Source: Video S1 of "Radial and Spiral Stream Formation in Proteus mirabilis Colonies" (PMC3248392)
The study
The authors combine experiments with a mathematical model to ask how patterns arise in colonies of the bacterium Proteus mirabilis. A colony contains two cell types: long swarmer cells, found mainly at the leading edge, and short swimmer cells, found mainly in the interior. Earlier work concentrated on the advance of the colony front.

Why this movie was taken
It is the basic record of a colony developing over time, with no comparison treatment. A drop of culture is inoculated on a hard, agar-like surface rich in nutrients. There is a single greyscale view of the whole-colony scale; individual cells are not resolved. No fluorescent marker is described; brighter areas probably mean more cells, but the paper does not say so for this movie. The strain is not given. The printed clock shows real date and time, from about 21:10 to 23:10 on the same day, about 2 h. Time since inoculation is not stated for these frames, and there is no scale bar.

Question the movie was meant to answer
How does the distribution of cells across the colony change with time, if at all, and where?

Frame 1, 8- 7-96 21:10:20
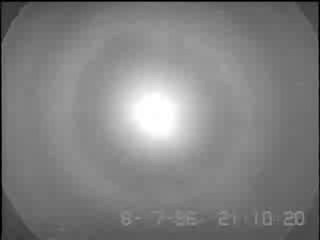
A Proteus mirabilis colony grows here on a hard, nutrient-rich surface and already has a radial structure. A dense centre, probably the inoculation site where cells have divided longest, falls off smoothly into a thinner zone, then a faint, broad, slightly denser ring. The colony continues beyond the ring: its sharp, thin-rimmed margin crosses all four corners of the view, about twice as far from the centre as the ring, with bare dark surface outside. So the ring lies in the interior. This reading assumes that brightness follows cell number; the core is saturated, which hides differences inside it, and uneven lighting may add to the central glow.

From other work, P. mirabilis swimmers elongate and gain many flagella under FlhDC control, swarm outward, then break up into shorter cells during consolidation, and repeated cycles leave concentric zones (PMC9478170). The faint ring could be such a zone; one frame cannot decide.

The open question is whether the interior is merely what the front leaves behind, or whether its swimmers still move and reorganise, perhaps by chemotaxis within the fluid layer. For now no spokes, spots or spirals stand out, although the coarse opening image would hide fine texture. That is the baseline for judging any later redistribution.

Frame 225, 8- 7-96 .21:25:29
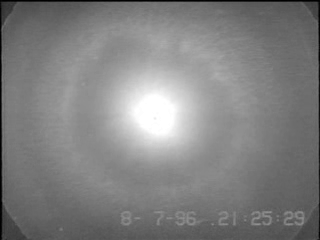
The colony is expanding at its edge while part of its interior begins to contract. Over these 15 minutes the margin advances steadily past fixed specks on the surface, uncovering less bare ground in every corner, so this is an active front, probably led by swarmers. Its distance from the centre grows by about 4%.

Meanwhile the core stays put, but cells on one arc of the ring gather unevenly: faint patches become more distinct and shift toward the centre by about 7% of their radius, roughly as far as the front moves outward. The rest of the ring shows no comparable shift. Local division would raise density where it stands rather than carry a patch inward, so movement of cells is more likely, although changing wetness or surface relief could also alter brightness.

The patches therefore move against the advance of the front, which is early evidence that interior cells are not simply carried or left behind by it. Fine streaks in and beyond the ring persist for minutes, but on this arc they lie too close to the camera's line pattern to be read confidently as cell streams. No spokes or spirals have clearly formed yet.

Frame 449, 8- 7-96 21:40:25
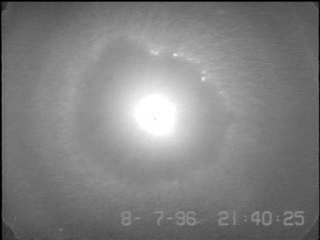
Cells are now gathering into compact clumps along the inner edge of the ring, and the clumps are moving toward the colony centre. On one arc, the diffuse patches keep drifting inward from 21:25, tighten by about 21:33 and become bright spots by 21:38–21:40, with a fainter one joining further along the arc. Division alone would not carry a patch inward or sharpen it within minutes, so this supports cell movement. A drying or flowing fluid layer could also contribute.

Faint streaks trail outward from the spots, now coherent enough to suggest streams feeding them. Probably motile swimmers are moving up an attractant gradient, perhaps one the cells themselves produce, so that denser spots recruit more cells. The movie shows no chemical signal and does not resolve cell type.

Elsewhere the ring stays diffuse, though on the opposite side its denser band also creeps inward. The colony margin keeps advancing at the same time, leaving only small corners of bare surface. Expansion at the front and contraction in the interior thus run together, in opposite directions, which a single outward growth process would not produce.

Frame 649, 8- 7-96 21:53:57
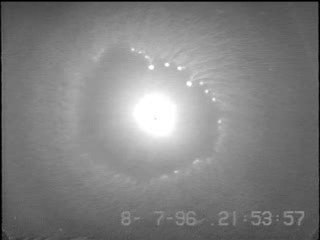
The colony's cells are condensing into discrete, inward-moving aggregates, and this behaviour is spreading around the ring. The earliest clumps have become round, bright spots and lead the way toward the core. A neighbouring pair fuses into one larger spot by 21:53, while new spots condense on both flanks of the first arc and, more weakly, on the opposite side. Part of the ring is still diffuse, so its regions are at different stages.

Curved streams now clearly converge on the brightest spot from the outer colony, which strengthens the idea of recruitment by cell movement. Probably swimmers climb a self-produced attractant: denser spots make more, draw in more cells and absorb neighbours. Fluid flow could still help carry them. On the first arc, spots also drift sideways in a shared direction as they move inward, perhaps reflecting a bias in how cells swim near a surface, though no full spiral has formed.

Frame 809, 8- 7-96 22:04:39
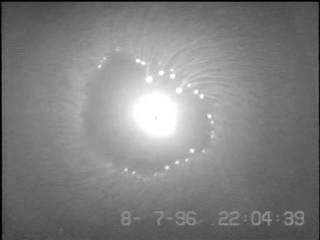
The colony's aggregates keep travelling inward, and the same behaviour now reaches most of its circumference. The leading spots near the first arc approach the dense core, while beads of cells have sharpened on the opposite arc and a few condense on a third flank, leaving one sector diffuse. That staggered but repeated sequence suggests a local self-organising rule, probably chemotactic recruitment, that starts once conditions allow. Cell density or attractant level could set the timing.

The streams feeding the largest spots are now thick and distinctly curved. One aggregate trails a strand linking it to smaller ones, and a new small spot condenses just behind a neighbouring leader, so streams may seed aggregates as well as supply them.

The sideways drift is no longer confined to the first arc: spots on several sides shift counterclockwise as viewed while moving inward. In other flagellated bacteria, counter-rotation of body and flagella makes swimmers curve near surfaces; a similar bias probably bends these streams into partial spirals. A rotating fluid flow remains possible.

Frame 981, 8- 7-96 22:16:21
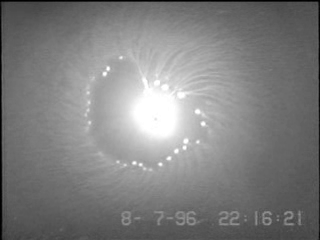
The colony is now delivering its aggregates into the dense core. The two leaders reach the core's edge at about 22:10–22:14 and disappear into its saturated brightness, so whether they disperse there or stay intact is hidden. The core is probably a strong attractant source itself, or the inward bias is set by a wider gradient.

Aggregates also keep coalescing: two neighbouring pairs on the first arc become single spots by about 22:08 and 22:13, passing through a bar-shaped stage. One product then stretches along the strand behind a leader, which suggests that streams guide followers as well as feed spots. Attraction between nearby sources would explain this, though a shared flow could also push them together.

The once diffuse sector is now beaded, leaving only a short gap, so the delayed onset there was a matter of timing, not inability. Most spots still shift counterclockwise as viewed, both leaders included. The follower on the strand is the exception: it runs nearly straight inward, as if the strand, and the aggregate ahead of it, set its path more than any sideways bias does.

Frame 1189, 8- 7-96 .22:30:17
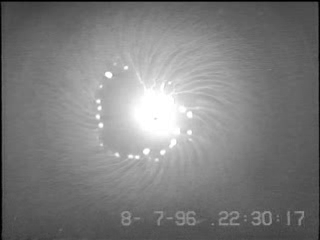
The colony's core is now recruiting cells directly through the streams, not only by receiving aggregates. On the first arc the remaining leaders merge into the core's glow by about 22:23, yet the curved streams behind them persist and run into its edge, and small new spots condense along them. The core, or attractant made by cells there, could therefore sustain a stream after its aggregate is gone; residual flow could also do so.

Elsewhere, coarsening dominates: pairs fuse on three sides between about 22:21 and 22:25, and the crowded row on the late arc thins to fewer, brighter spots. Beads also fill the last gap. One fusion product then almost stops while its smaller neighbours keep moving inward. A single shared inward flow predicts this poorly; probably this dense aggregate now holds its cells by its own local attractant peak, outweighing the core's pull. A local change in surface wetness could also stall it.

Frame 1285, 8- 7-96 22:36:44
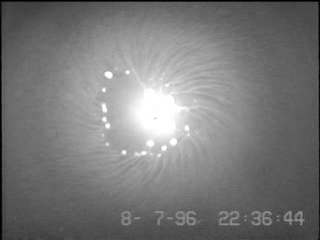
The colony's core is drawing in whole aggregates, and one is visibly deformed on the way. On the flank opposite the late arc, two aggregates join the core's glow; the outer one stretches from a round spot into a tapered bridge that meets an incoming stream by 22:36. Its cells are probably being recruited individually toward the stronger attractant source, although fluid flow could also stretch it.

Coarsening continues locally. Two neighbours on the late arc close up into a single rod, probably fusing, and a lobed aggregate near the core rounds up, as expected if cells climb a shared attractant peak.

The stalled aggregate has not moved, while its small neighbours advance inward without falling into it, so its pull is probably short-ranged. The rounded aggregate also barely moves, yet another large one keeps approaching the core. Size alone therefore does not explain stalling, which weakens my self-holding explanation and leaves local wetness or surface anchoring more plausible. Most travelling spots keep their counterclockwise drift.

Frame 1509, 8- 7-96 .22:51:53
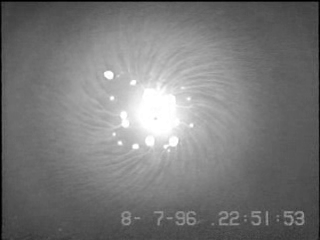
The colony's large aggregates now behave as local recruiting centres. The one that was still approaching the core takes in the small pair behind it: by 22:39 the pair has stretched into a curved band touching it, which shrinks to a thin stream and is largely absorbed by 22:42, leaving the aggregate bigger. It now hardly moves either. Its stationary large neighbour draws in a smaller spot, which had itself just absorbed a still smaller one, by about 22:49, leaving a remnant outside. Such rapid, directed transfer suggests swimmers climbing a steep local attractant gradient, not growth.

The stalled outer aggregate stays put, yet its bright area grows by roughly 40%, so it keeps gaining cells without moving. I discounted size too quickly: dense aggregates may hold their cells by self-attraction once they have recruited enough, though the core's edge may simply be where the inward pull ends, and surface anchoring remains possible.

Smaller and mid-sized aggregates keep moving inward. On the late arc, the rod rounds up, the next pair fuses, and by 22:51 the two products touch, fed by converging streams. Elsewhere, the core absorbs the tapered bridge, whose stream persists, and other spots enter its glow.

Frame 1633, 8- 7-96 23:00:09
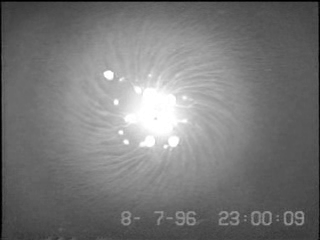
The colony's core takes in another round of aggregates. On the late arc, the two touching products fuse by about 22:55, then the merged body extends inward and joins the core's glow by 23:00. On two other sides, smaller aggregates lengthen toward the core as they reach its edge, one through a narrow bridge. Leading cells probably respond first to the steeper attractant gradient there, although fluid flow could also stretch them.

Local recruitment continues: an aggregate drifting counterclockwise reaches the rounded one beside the core and is in contact with it by 23:00. That large recipient, its neighbour and the stalled outer aggregate stay put.

A small spot next to the stalled aggregate brightens yet moves away, inward, so the stalled aggregate's pull there is weak. The large fused body's mobility shows again that size alone does not stop aggregates; anchoring, or older cells losing motility, might. The curved streams persist, and a new small spot condenses on the first arc, so outer cells probably still supply the interior.

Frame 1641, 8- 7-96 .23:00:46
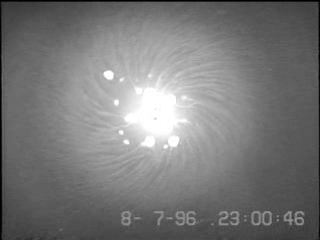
The aggregate beside the core is steadily absorbing the neighbour that had reached it. The two already touch by about 22:58, and the smaller body narrows over the following minutes; in these 37 seconds the already shrunken lobe only tapers further into a short tail, while the recipient stays put. A transfer completed over minutes, and directed into one partner, cannot be division. Most likely the smaller body's swimmers climb the recipient's steeper attractant gradient, although surface tension or flow in the shared fluid film could also pull two dense masses together once they touch.

On the opposite side of the core, the small aggregate nearing its edge broadens from an elongated spot into a wedge, with the thin stream that already trailed it still attached at its outer end. Its cells are probably spreading toward the core while more may arrive from behind.

The stalled outer aggregate and the core's large neighbour do not visibly change, and the curved streams persist. So short-range merging outpaces any wider rearrangement here.

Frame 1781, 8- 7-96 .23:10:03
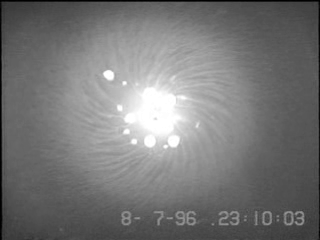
The colony's interior is still turning loose cells into aggregates and drawing aggregates together. The rounded aggregate beside the core finishes absorbing its neighbour by 23:02 and then becomes nearly circular, as expected if its cells climb a shared attractant peak, though surface tension could also round it. The core takes in the wedge by about 23:04. The fused body from the late arc, by contrast, remains a distinct rounded lobe at the core's edge, so aggregates that arrive there need not disperse.

Among the curved streams across the core, two faint spots condense by about 23:05 and join into a short rod by 23:10. Outer cells therefore probably remain motile and able to start new aggregates.

Mid-sized aggregates keep moving inward with a counterclockwise drift. The stalled outer aggregate's small neighbour again moves away from it, while the stalled one still enlarges in place. A small spot between the two large stationary aggregates also stays put. It could be held between competing attractant sources, but local anchoring would explain all three.

Over two hours the interior has drawn itself inward and into aggregates, whereas the front moved outward until it left the view by about 22:00. The interior is therefore no passive residue of the front.

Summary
The colony's interior cells reorganise themselves by collective movement, probably swimmers climbing gradients of an attractant they themselves produce, while the colony front still expands. At 21:10 a dense core is surrounded by a thinner zone and a faint diffuse ring; the colony margin lies about twice as far out and advances steadily until it leaves the view by about 22:00. Meanwhile cells on one arc of the ring drift inward and, between about 21:25 and 21:40, condense into spots. By 21:54 curved streams converge on the brightest spot, and by 22:16 aggregates have formed around nearly the whole ring. Leading aggregates enter the core's glow from about 22:10, and streams behind them persist and reach its edge. From 22:20 fusion with neighbours becomes widespread, leaving fewer, larger aggregates. Three large ones end up nearly stationary, while smaller ones keep moving inward with a counterclockwise drift. By 23:10 curved streams surround the core and new small spots still condense among them. Patches that move and merge within minutes rule out division as the main cause, but the movie shows no attractant, and fluid flow could contribute.

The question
The distribution changes strongly, in two places and in opposite directions. At the edge, the front moves outward at a steady pace (21:10 to about 22:00). In the interior, a diffuse ring (21:10) becomes discrete spots on one side (21:40), spots on several sides (21:54), then a nearly complete beaded ring with streams that has contracted inward (22:30), and finally a few large aggregates near the core within a spiral-like field of streams (22:51, 23:10). The movie answers clearly how and where, within this field and assuming brightness follows cell number; the saturated core hides changes inside it. It answers why only partly: cell type, attractant and fluid flow are not visible. Interior and front can be compared only until the margin leaves the view, so whether the front later pauses or consolidates is unknown.

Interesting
1. Most streams and drifting spots share one handedness: 55 of 57 aggregates tracked moving inward also shift counterclockwise as viewed, typically by about 0.4 of their inward travel. This could reflect cells curving near a surface as their flagella and bodies counter-rotate. In E. coli, cells circle clockwise near a solid surface and counterclockwise near a liquid–air interface (PMC4438609), so the handedness might tell which boundary the cells swim along. The shared curvature is clear; the cause is moderately likely. Track labelled cells alongside passive beads to separate swimming from flow, and compare cells swimming near the upper and lower boundaries of the fluid.

2. The outer large aggregate stays put from about 22:22 to 23:10 while its bright area more than doubles and small neighbours move past or away, yet another large fused body reaches the core by 23:00. Anchoring, lost motility or self-attraction could explain stalling. In simulations of E. coli, spots are static when attraction to the secreted signal dominates, and become motile and merge when the response to an ambient nutrient gradient is stronger (PMC3789734), so a changing balance of pulls is a further possibility. The stalling is certain, its cause is not. Photobleach labelled aggregates to measure cell exchange, and map local wetness.

3. Aggregation starts on one arc and reaches the last sectors about 35 to 50 minutes later. Onset may need a threshold of density or attractant; uneven wetness is equally plausible. Vary local density or moisture, and test chemotaxis mutants that still swim.

